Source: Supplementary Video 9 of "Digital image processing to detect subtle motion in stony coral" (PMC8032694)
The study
The authors photograph one fragment (about 15 mm × 20 mm) of the stony coral Montipora capricornis in an aquarium under day and night lighting, and use image-analysis methods to measure and visualise tissue movements too subtle to see by eye.

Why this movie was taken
It is the daytime motion-magnification movie. Day means white ceiling light plus a blue aquarium light; no stain or reporter is used. The fragment, with four polyps with short tentacles on its nearly flat surface, was photographed with a macro lens every 2 min, 200 pictures per light condition. After a title card, three panels show the same coral and the same pictures, with motion magnified 75 times in a different frequency range: 0.04–0.06 (left), 0.14–0.16 (middle) and 0.22–0.24 min⁻¹ (right). Movements are therefore computationally exaggerated, not true size. Playback is 10 pictures per second (1200× speed, as printed). No clock or scale bar is visible in the frames supplied.

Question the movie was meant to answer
What movement, if any, does the coral show in each frequency range in daylight, and where on the fragment?

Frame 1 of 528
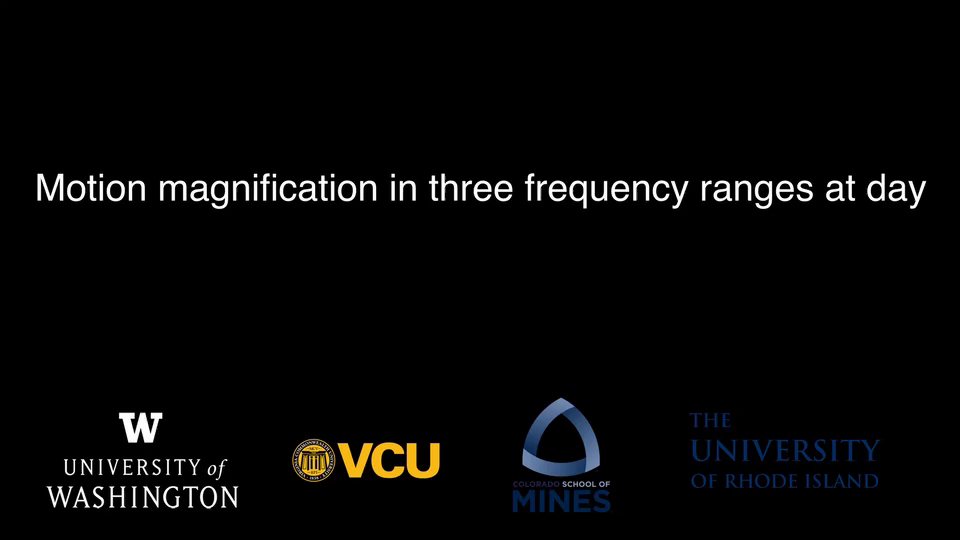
Montipora capricornis is a colony of small polyps joined by a thin living sheet, the coenosarc, stretched over a rigid aragonite skeleton. In corals generally, two epithelia, separated by mesoglea, line a shared gastrovascular system. Epitheliomuscular cells, coordinated by a nerve net, contract against the fluid inside to extend or withdraw polyps and tentacles, while cilia move fluid and mucus. Gastrodermal cells house photosynthetic algae, so daylight fuels the colony; many corals expand their polyps more at night to feed.

The experiment asks whether this seemingly still tissue moves rhythmically by day, and whether polyps and coenosarc differ. The three bands correspond to periods of about 17–25, 6–7 and 4–4.5 minutes, slow enough for muscle-driven contraction or changes in tissue inflation, but far too slow to follow individual ciliary beats. The skeleton cannot flex on these timescales, so local displacement should come from soft tissue, though the 75-fold magnification also exaggerates flicker, water disturbance and noise, and the fastest band lies just below the 0.25 min⁻¹ sampling limit.

The coral's present state is unknown: this opening frame is only the title card announcing the daytime condition, and shows no polyp or tissue, so polyp extension and movement cannot yet be judged.

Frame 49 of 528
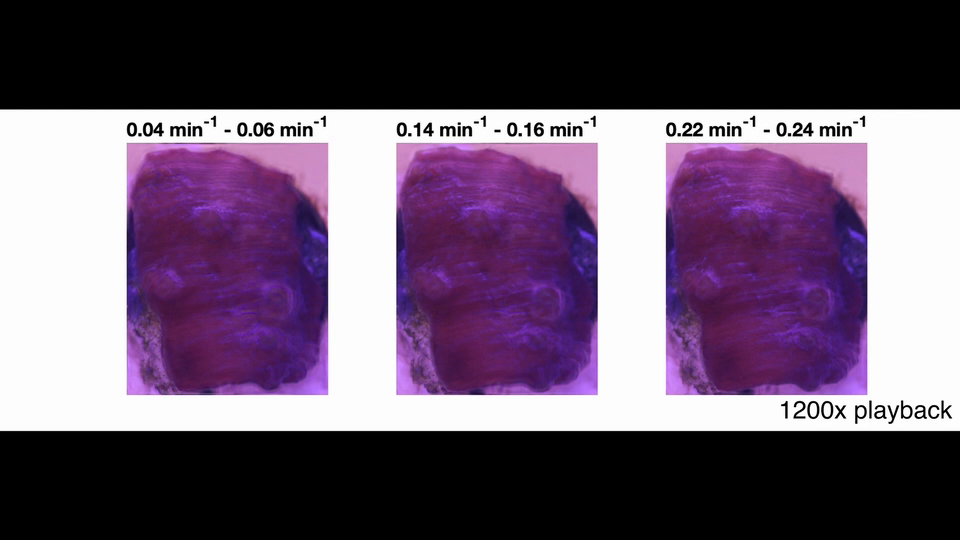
The coral now comes into view as a continuous sheet of coenosarc over a nearly flat skeletal plate, with its polyps sitting low in the sheet. At least three show as rounded discs or mounds, the clearest a ring near one side margin; a fourth probably lies below it, where its outline is vague. No long tentacles project, which fits the short-tentacled polyps of this fragment, though at this resolution I cannot tell a withdrawn polyp from a modestly open one. The fine parallel ridges across the coenosarc probably follow the underlying skeleton, so they offer a useful reference for tissue sliding or swelling.

The ringed polyp looks rounder and crisper in the two faster bands than in the slowest. If the panels show the same photograph, this could be a band-dependent displacement of its soft tissue, but magnification artefact could also cause it. With no earlier view of the coral, rhythm cannot yet be judged.

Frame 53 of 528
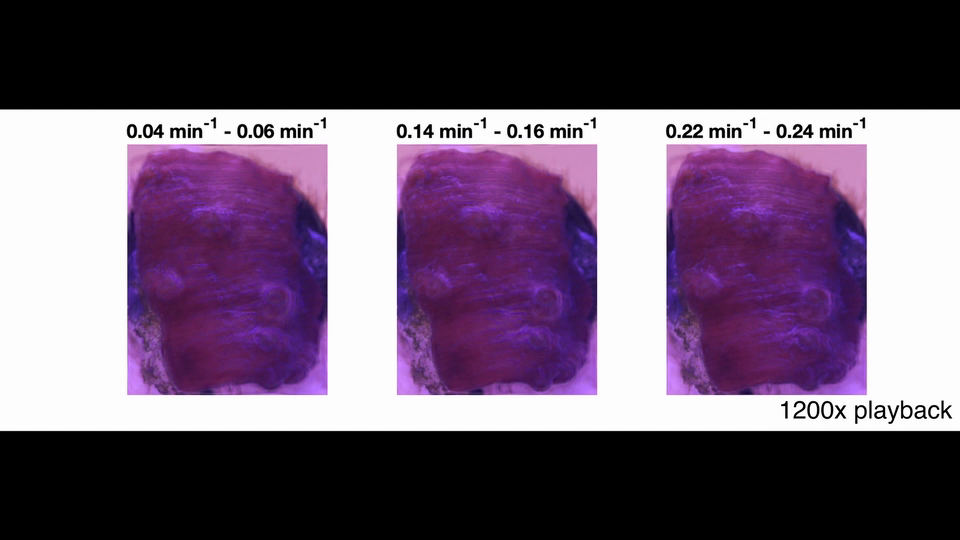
The coral shows no clear contraction or expansion over this interval, a single picture step of about 2 minutes. The polyps stay low in the coenosarc, no tentacles emerge, and the ridged sheet between them keeps its pattern. The most noticeable changes are at the polyps: in the slowest band, the ringed polyp's rim shows slightly different concentric contours, and the arcs of the neighbouring polyp below it vary too. That is where soft tissue could most easily deform, as polyp-wall muscle tone or the volume of gastrovascular fluid shifts, while the thin coenosarc is held close to the skeleton.

I would not yet call this motion biological. The bare rubble beside the colony shifts with the coral in this first step, and faint duplicate contours appear along the colony margin, extending into open water, as 75-fold magnification can produce. Two minutes is about a tenth of a slow cycle, a third of a middle cycle and half of a fast one, so no rhythm can be established.

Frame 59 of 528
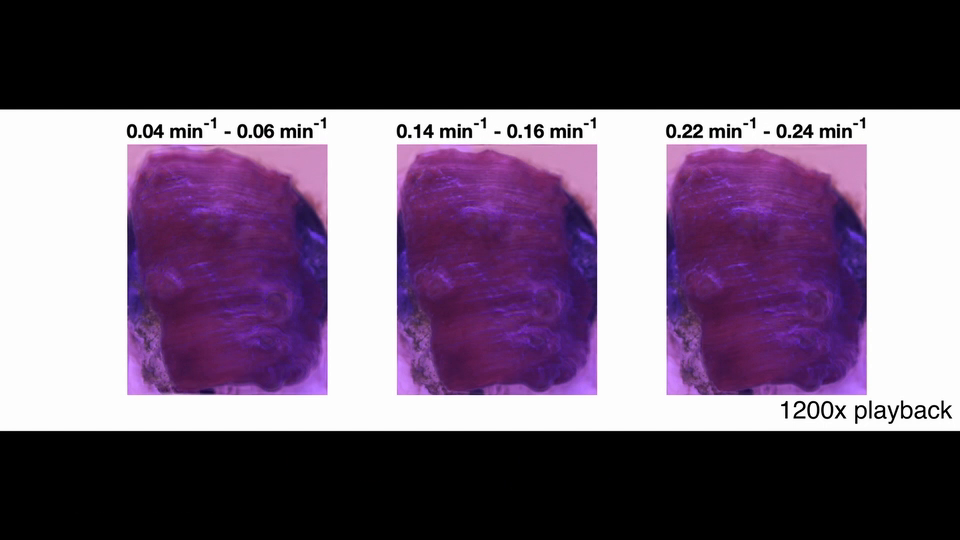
The polyps remain the places where the coral's surface changes most, while the coenosarc between them holds its ridge pattern. Over about 6 minutes of real time, the ringed polyp loses much of its diffuse outer halo in the slowest band and ends as a tighter ring. In all three bands its rim breaks up in one picture and sharpens again in the next, and the polyp below it ends with a clearer edge. No tentacles emerge and no polyp visibly withdraws.

The tightening could reflect a slight deflation or rise in muscle tone around the polyp's oral disc, moving a little fluid into the shared gastrovascular system, but this is a guess. In the same picture in which the rim breaks up, the coral darkens slightly and the bright coenosarc streaks fade, while the water beyond it keeps its brightness. A change in the tissue surface is therefore a better explanation than the lamps, though its cause is not visible. Since only about a quarter of a slow cycle has passed, this could be one phase of an oscillation or an isolated shift. The middle and fast bands have had roughly one cycle, too little to show a repeating rhythm.

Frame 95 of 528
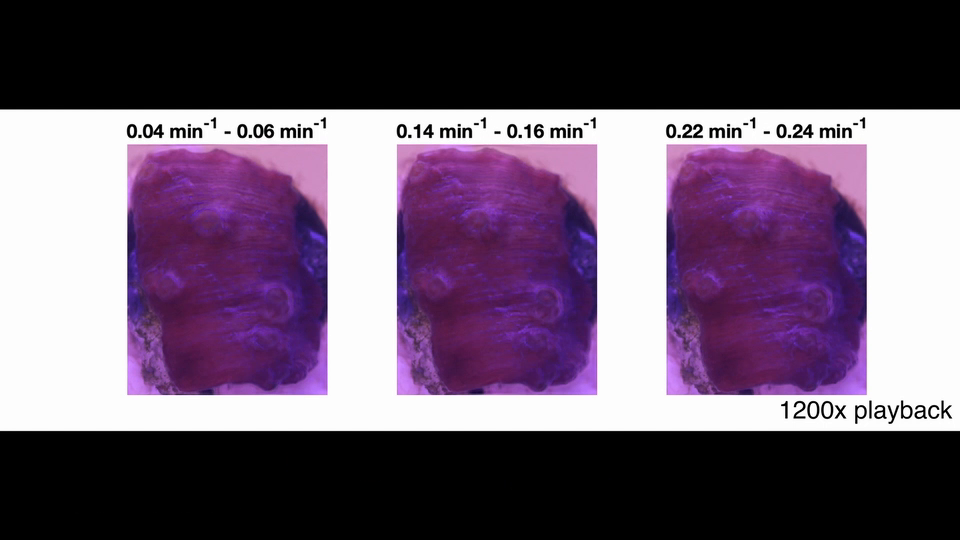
The polyp in the upper middle of the colony seems to swell or partly extend from the coenosarc. Over roughly 30 minutes its site changes from a flat, streaked patch to a rounded mound with a distinct outline. The mound begins to show about a third of the way through, is clear by halfway and then persists. Because it appears in all three bands and stays, it is probably a real, sustained change in the original photographs, not an oscillation created by magnification.

The likely mechanism is hydraulic: the polyp's muscles relax while gastrovascular fluid fills its cavity, though local tissue swelling could look similar. The ringed polyp also ends with a broader, brighter rim, so its earlier tightening did not last. No long tentacles emerge, and the coenosarc keeps its ridges. The slowest band has now had more than one cycle, but I see no clear repeating pattern.

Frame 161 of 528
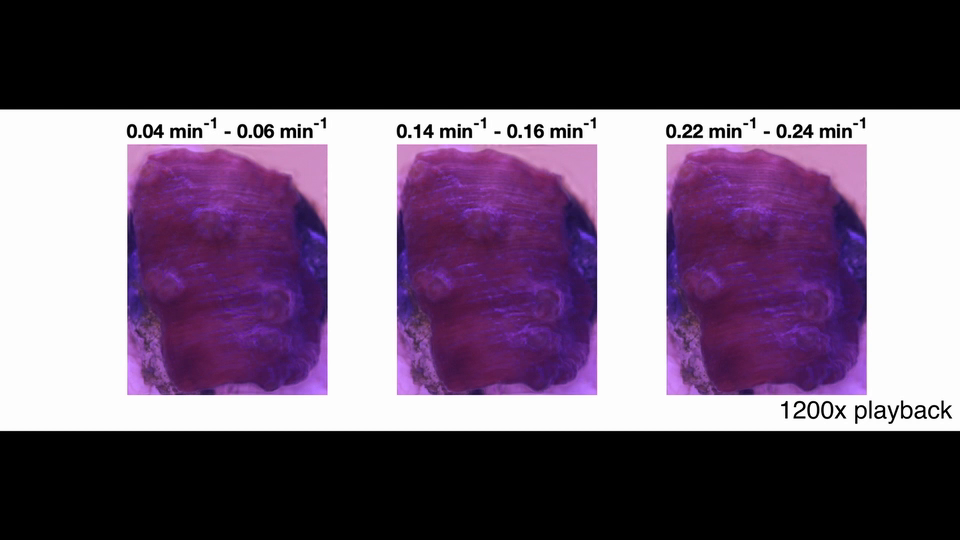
All four polyps pale together for one picture about 30 minutes into this 55-minute interval, the first sign that they can act at once. The ringed polyp's dark disc fills in most, the upper-middle and lowest polyps follow, the opposite-side polyp changes least, and the next picture shows them back near their earlier state. The event therefore lasts less than about 4 minutes. It is equally strong in all three bands, so it lies in the original photographs, and it could be a brief joint contraction that closes tissue over the oral discs, or a brief swelling.

Between pictures the polyps keep reshaping in place, with no lasting shift toward full expansion or withdrawal. The upper-middle polyp loses its crisp outline, becomes a vague, darker patch about halfway through, then regains a softer rounded form, which weakens my earlier reading of its swelling as sustained. Polyp-wall muscles may be adjusting their tone and shifting small volumes of gastrovascular fluid. The coenosarc keeps its ridges and no long tentacles emerge. The slowest band has had two to three cycles, yet a single joint pulse cannot show a rhythm.

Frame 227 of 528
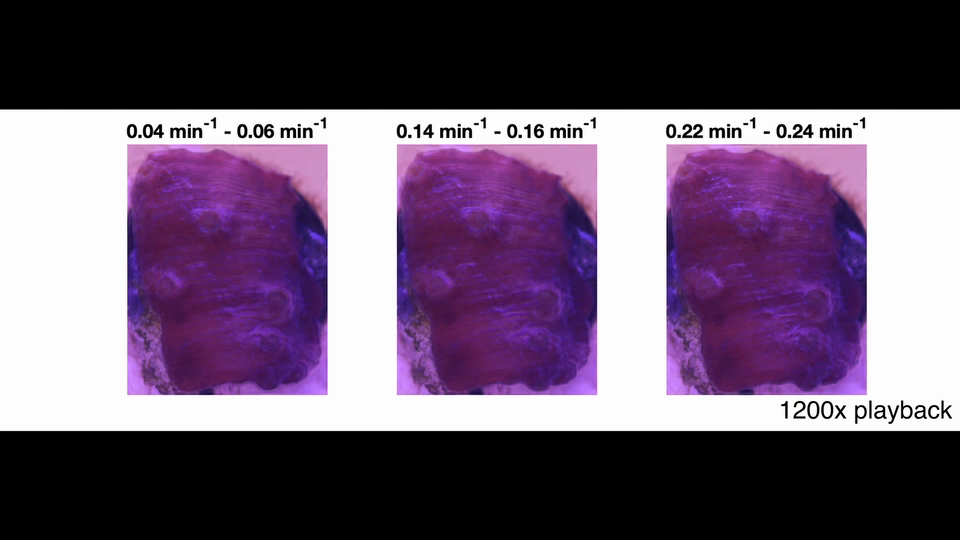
The four polyps pale and round up together for one picture about 48 minutes into this 55-minute interval, then return by the next. The upper-middle polyp becomes a full, pale dome, the ringed and opposite-side polyps lose their dark centres, and the lowest polyp joins more weakly. This repeats the brief joint pulse of about 70 minutes earlier, is equal in all three bands, and leaves the bare rubble beside the colony unchanged. A nerve-net signal that contracts all the polyps would suit the timing; a short pressure rise in the shared cavity is the main alternative.

Apart from this, the polyps become better defined against the coenosarc. The upper-middle polyp goes from a vague patch to a compact round disc with a bright upper rim, which sharpens by about halfway and largely holds, and the opposite-side polyp ends as a rounder mound. No tentacles emerge, so this is not full expansion. The upper polyp's slow change also ends alike in all bands and outlasts a slow cycle, so it is more likely a drift in the original pictures, from fluid filling or relaxing muscle, than a magnified oscillation. The coenosarc keeps its ridges, and two pulses do not make a rhythm.

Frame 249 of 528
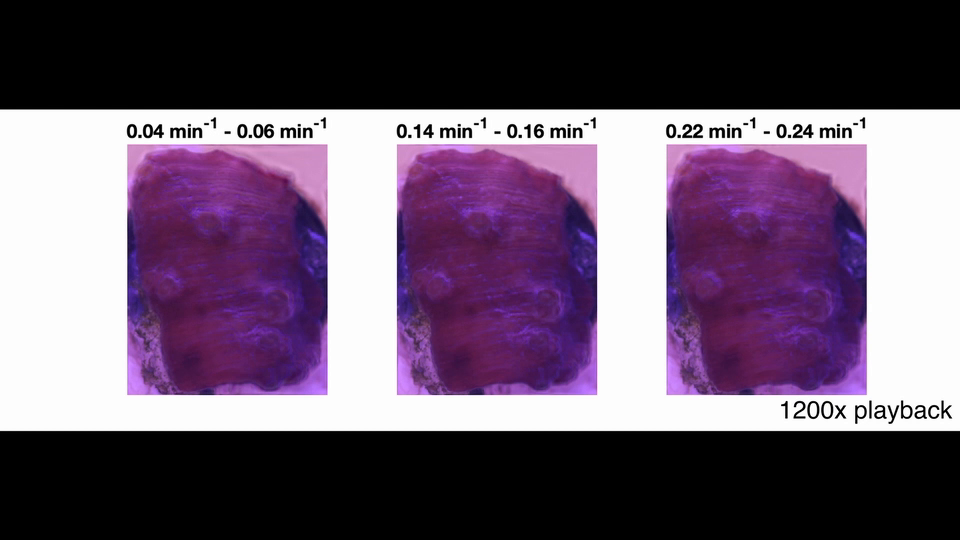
The coral stays in much the same state over roughly 18 minutes: its polyps remain low, none clearly extends or withdraws, and no tentacles emerge. The upper-middle polyp keeps its compact, rounded disc in all three bands, supporting the earlier reading of a slow, sustained change in its shape. Steady muscle tone and a stable volume of gastrovascular fluid could hold it there.

The polyp at the opposite margin from the ringed one varies most. Its bright upper edge changes shape and ends softer, and the lowest polyp's ring also ends less distinct, so their earlier clearer outlines were not lasting inflation. Small adjustments of the oral disc could do this, but the bright coenosarc ridges also dim as the whole fragment darkens slightly, so lighting may explain part of it. About one slow cycle has passed without a clear swell and return at any polyp, and I see no synchrony between them.

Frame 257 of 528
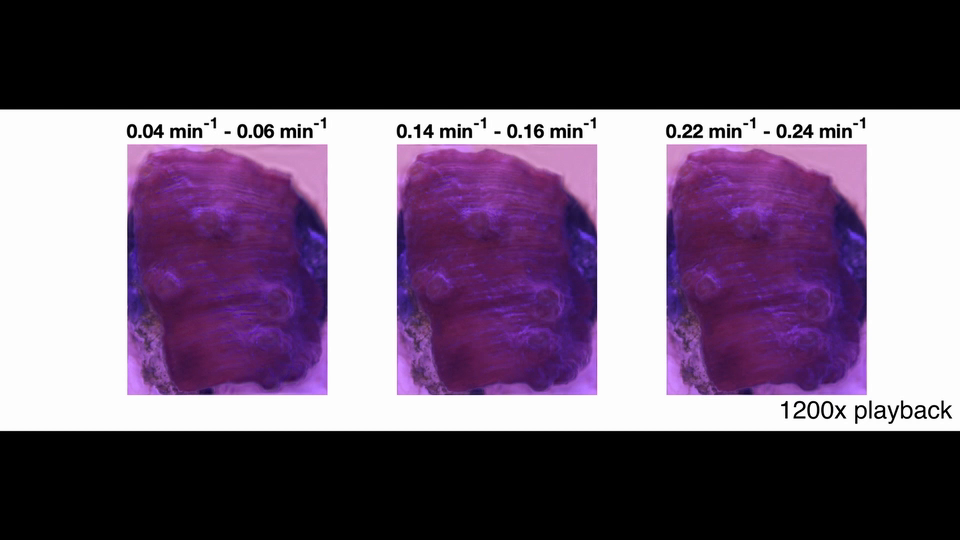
The ringed polyp shows the only change I would single out, and it is small: over roughly 7 minutes its rim draws into a tighter, rounder outline around a darker disc, most noticeably in the slowest band. A slight rise in muscle tone around the oral disc, or a little fluid leaving the polyp cavity, could do this, but so could a changed highlight on its wet surface. The other polyps only vary in the brightness and texture of their rims. The upper-middle polyp keeps its rounded disc, no tentacles emerge, and the coenosarc ridges hold their pattern.

This spans only about a third of a slow cycle and one middle cycle. The fast band has had about one and a half cycles, but with pictures 2 minutes apart it is sampled barely twice per cycle, so its alternations cannot reveal how a contraction unfolds. The ringed polyp's tightening is therefore not yet evidence of a rhythm.

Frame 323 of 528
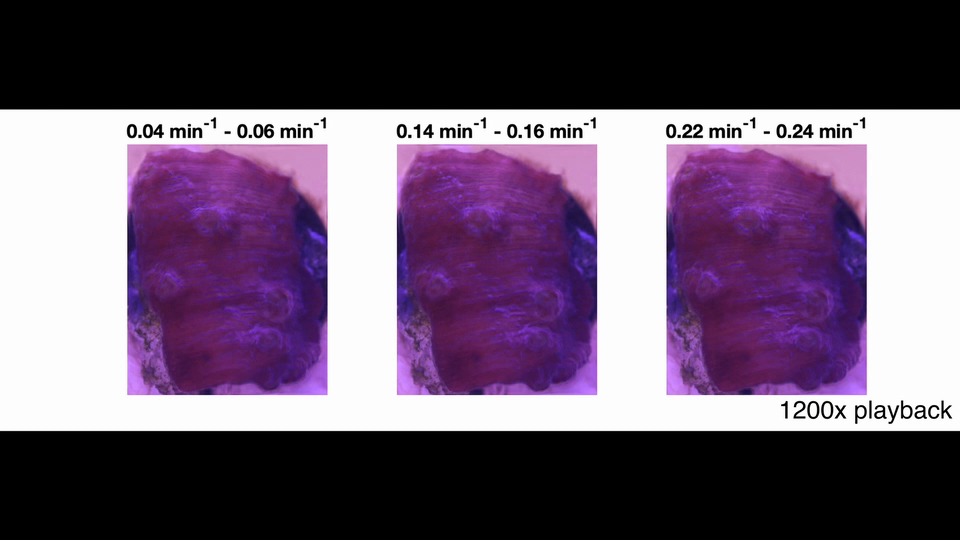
The polyps make two joint pulses, about 12 and 28 minutes into this 55-minute interval and so only 16 minutes apart. Each fills one picture and is gone by the next, so it lasts less than about 4 minutes. In the first, the upper-middle and lowest polyps become pale, full mounds, the opposite-side polyp becomes a rounder dome, and the ringed polyp joins weakly. In the second, all four lose their dark centres about equally, and a small rounded site at the colony corner beyond the opposite-side polyp, probably another polyp, pales with them. No long tentacles emerge.

Both pulses look alike in all three bands, so they were present in the original photographs. The bare rubble, the water and the smooth coenosarc barely change, so a lamp flicker or defocus is a poor explanation, although the bright coenosarc streaks dim. The polyps may contract together, drawing in their oral discs under a shared nerve-net signal, or they may fill briefly from connected cavities; the pictures cannot decide between these. In Hydra, another cnidarian, nerve cells start spontaneous contraction bursts (PMC3882753).

The coordination now looks real, but the gaps between pulses differ too much for a regular rhythm.

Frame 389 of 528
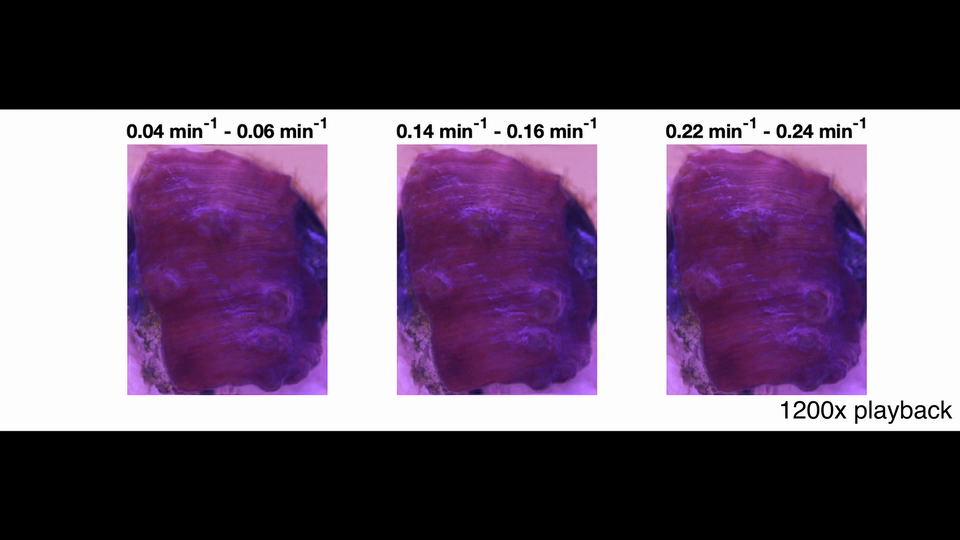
All four polyps pulse together about 10 minutes into this 55-minute interval, the strongest joint event so far. For one picture their dark discs are replaced by pale domes, about 9 to 17% brighter and greatest at the ringed polyp, and by the next picture they are back. It comes about 38 minutes after the previous pulse. The rubble, the water and the smooth coenosarc hold steady, so a change at the polyps themselves is the best reading: probably a shared contraction closing tissue over the discs, or else a brief inflation.

Afterwards the upper-middle polyp loses its compact disc. It holds its rounded outline until about two-thirds of the way through, then its disc darkens and ends as a dark, ragged patch beneath a bright, streaky rim. A little fluid leaving its cavity, or its oral disc sinking as muscle tone rises, could explain this. The change looks alike in all three bands, so it was probably in the original photographs, and the earlier compact shape was a long phase, not a settled state. At about the same time the ringed polyp's rim breaks up for one picture, without any polyp paling, so this is not another joint pulse. No tentacles emerge.

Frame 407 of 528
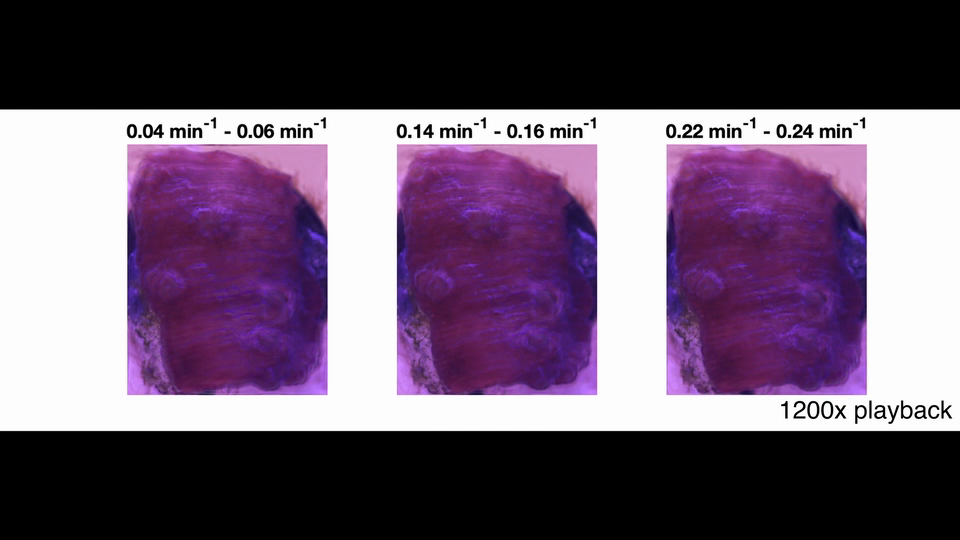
The polyps show no sustained swelling or withdrawal over roughly 15 minutes. The opposite-side polyp stays a low mound under its bright, streaky rim and gains some nested contours without becoming paler, so I see no evidence that it fills. The ringed polyp stays a crisp ring around a dark disc for most of the interval, and the upper-middle polyp remains a soft patch that has not regained its compact disc.

In the last picture the ringed polyp's rim breaks up, and the lowest polyp's ring blurs with it. The bright coenosarc streaks dim, and the upper-middle and opposite-side polyps darken slightly. The water beyond the colony darkens in the same picture, so a dip in the light explains much of this, though not necessarily the altered rim. It differs from the joint pulses, in which the polyps become paler while the water stays steady, so I would not count it as another. No tentacles emerge.

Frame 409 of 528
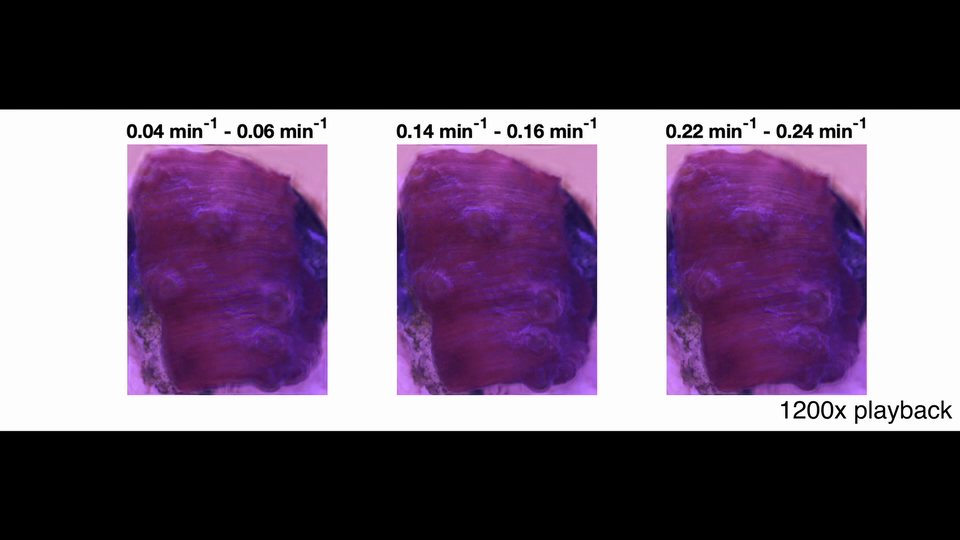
The coral recovers from its brief dimming within one picture step of about 2 minutes. The ringed polyp regains a rounder disc and clearer rim, and the lowest polyp's upper rim firms slightly. The opposite-side polyp keeps its mound, with simpler, fewer nested contours, and the upper-middle polyp changes little. The coenosarc streaks brighten again and no tentacles emerge.

Because the water beyond the colony brightens at the same moment, restored light accounts for much of this, and I would not read it as one polyp tightening while another relaxes. The ringed polyp's rim might also have reset through a small change in muscle tone, which can happen within this time in corals, but nothing here isolates it. The recovery looks similar in all three bands, so it was probably in the original pictures, and a single step cannot show a rhythm.

